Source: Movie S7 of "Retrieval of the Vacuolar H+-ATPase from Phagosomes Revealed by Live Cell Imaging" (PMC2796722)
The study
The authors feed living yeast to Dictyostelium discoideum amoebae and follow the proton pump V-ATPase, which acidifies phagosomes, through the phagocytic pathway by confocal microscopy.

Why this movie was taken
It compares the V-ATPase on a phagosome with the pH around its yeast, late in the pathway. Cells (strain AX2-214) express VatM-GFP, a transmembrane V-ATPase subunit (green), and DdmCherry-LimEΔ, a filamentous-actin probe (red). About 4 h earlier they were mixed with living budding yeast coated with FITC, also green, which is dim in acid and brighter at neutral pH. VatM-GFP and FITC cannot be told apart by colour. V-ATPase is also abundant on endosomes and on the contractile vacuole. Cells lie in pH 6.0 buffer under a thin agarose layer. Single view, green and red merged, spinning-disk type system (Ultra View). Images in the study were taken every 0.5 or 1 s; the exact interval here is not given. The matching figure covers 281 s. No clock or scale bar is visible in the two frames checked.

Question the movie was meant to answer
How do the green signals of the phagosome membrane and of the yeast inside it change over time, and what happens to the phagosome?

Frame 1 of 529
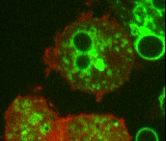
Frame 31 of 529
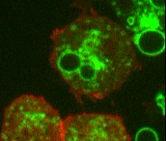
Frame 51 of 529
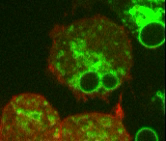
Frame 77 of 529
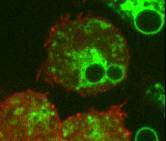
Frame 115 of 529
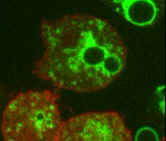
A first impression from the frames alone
Yeast pair and probable nucleus circulate together on opposite sides of the cell. Seen in the sampled frames: the pair goes from one flank (1-31) through the base (46-61), opposite flank (76-136, 197-213) and far end (227-242) back to the first flank (257-272), close to a full turn with some back-steps. The probable nucleus stays roughly opposite and shifts in the same sense, from the right (16-31) over the top (51-61) to the left (91-197), then to the base (242-272). Both later turn back (287-347). The contact with the lower-left neighbour stays in place during part of this, so the interior seems to turn relative to the cortex. Inference: the 'cortical visits' may be by-products of rotation of the whole microtubule array or endoplasm. This revises the notes, which favoured phagosome-specific transport and used the visits to argue that maturation limits exocytosis.

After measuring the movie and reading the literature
Nucleus, swallowed yeast and vesicles turn together
Inside one amoeba the nucleus, a swallowed yeast pair and the small vesicles near the edge swing round in the same direction in two bursts, then swing back; whether the cell's edge stays behind is likely but not settled.

What could not be tested comes first. There is no tubulin, nuclear or membrane landmark in this movie and no perturbation, so the cause of the motion is open, and the test of whether the edge turns is inconclusive. All positive evidence is from one cell; none of four other movies opened repeats it (three measured, S6 by eye).

The movie shows an amoeba carrying a budded yeast shortly before expelling it. The first reader proposed that yeast and nucleus go round together, so the phagosome's visits to the edge may reflect turning of the whole interior. I tracked both yeasts, the nucleus-like region and the body outline in every frame.

The observation holds. From frame 1 to 270 the nucleus turned 266 degrees and the nucleus-to-pair line 330 degrees in the same sense; both then turned back. The deciding test was a third witness: outer vesicles, with yeasts and nucleus masked out, turned +102, +27, +117 and -136 degrees in four successive phases, and followed the nucleus (0.81) and pair (0.66) above circular-shift nulls. So this is more than two bulky bodies avoiding each other.

Several results weaken a rigid-body picture. The pair turned up to twice as far as the vesicles; its own axis is not coupled beyond chance; and inner vesicles still read +80 to +124 degrees, with large errors, in the phase when outer ones nearly stopped.

At the edge, the brightest actin sector stayed at 180-240 degrees while the nucleus swept past and returned, which favours an interior turning inside a slower edge. But this sector wandered early, later includes a redder neighbour, and ruffles can rebuild in place. Rim shifts are near zero at short lags, scattered at longer ones, and slightly in the interior's direction in the reversal; the positive control covered only lag 4. Whole-cell turning, which S9 resembles by eye, stays possible.

The interpretation is partly supported. In frames 75-185 the pair moved to the centre and its axis swung back about 110 degrees with little matching motion of nucleus or outer vesicles. The phagosome has motion of its own, so 'by-products only' is too strong.

The paper mentions vigorous phagosome movement and microtubule transport, and Figure 4 shows the dark region on opposite sides of the pair, but rotation is not described in the passages read. With dynein disturbed, the microtubule network in this species circulates, and 3.1% of fixed control cells had comet arrays. This is best read as a possible unperturbed relative of that behaviour.

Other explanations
1. Whole-cell turning or rolling, cortex included (about 25%). For: S9 looks like this by eye; the red rim at 34-40 px, lag 4, has small mean shifts of the same sign as the interior (+0.24, 0.00, +0.31, -0.34 deg/frame); in the reversal the rim reads -0.3 to -1.2 at every lag; the raw red signal correlates 0.43 with the line's angular velocity, no null run. Against: these shifts are well below the interior's, and the rim sector stays within 180-240 deg. Ruffles and contacts can re-form in place, so they are not membrane marks.
2. Phagosome transport that stirs or displaces nucleus and vesicles (about 20%; a cause that can produce bulk turning, so it overlaps the main description). For: the pair turns more than the vesicles; a nucleus-pair correlation of 0.52 remains after removing outer flow; independent pair motion in the pause. Against: outer vesicles follow the nucleus best (0.81).
3. Actin-driven flow. Not testable here; no clear travelling rim signal.
4. Artefact (under 3%). Angles are about the cell's own centre, the measured neighbour does not turn, overlays agree.
5. Dark region not the nucleus. It excludes green, keeps red signal unlike yeast, and persists; very likely the nucleus but unmarked.

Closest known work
Nearest: PMC2396615 (passages opened). In dynein-inhibited Dictyostelium the whole microtubule network 'became motile and circulated throughout the cytoplasm'; 19 of 607 fixed AX-2 controls (3.1%) had comet arrays. Same: interior apparatus circulating as a unit. Differs: motor perturbed, microtubules imaged. Left as new: live, reversible co-turning of nucleus, phagosome and endosomes in 1 cell without motor perturbation.
PMC5946106 (passages opened): comet arrays up to 2.5 um/s after dynein perturbation; centrosome firmly attached to nucleus.
PMC7140473 (passages opened): array uncouples from cortex and becomes motile.
PMC9179490 (passages opened): centrosome-nucleus axis in migrating cells; no rotation in the passages read.
PMC2131778 (abstract only): microtubule-based rotational streaming in Paramecium, constant direction.

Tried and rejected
Watershed mask centroid merged neighbours; replaced by a fitted circle. Vesicle-cluster angle rejected: centroid 3-4 px from the cell centre early on. First red-rim correlations are dominated by static outline; repeated with static structure removed. That repeat is still inconclusive: near-zero shift at lags 2-3 (0 to -0.5 deg/frame), but scattered values at lag 4 (1.0, 0.75, -7, -0.75) and lag 6 (-2.2, 2.0, 3.0, -1.2). The rotated positive control was run only at lag 4 and overestimated (1.5 for a true 0.36 in the slow phase), so it does not validate lags 2-3. Pair angle near the centre (frames 165-185, after 320) not used. Absolute speed not given, since the frame interval is not stated for this movie.

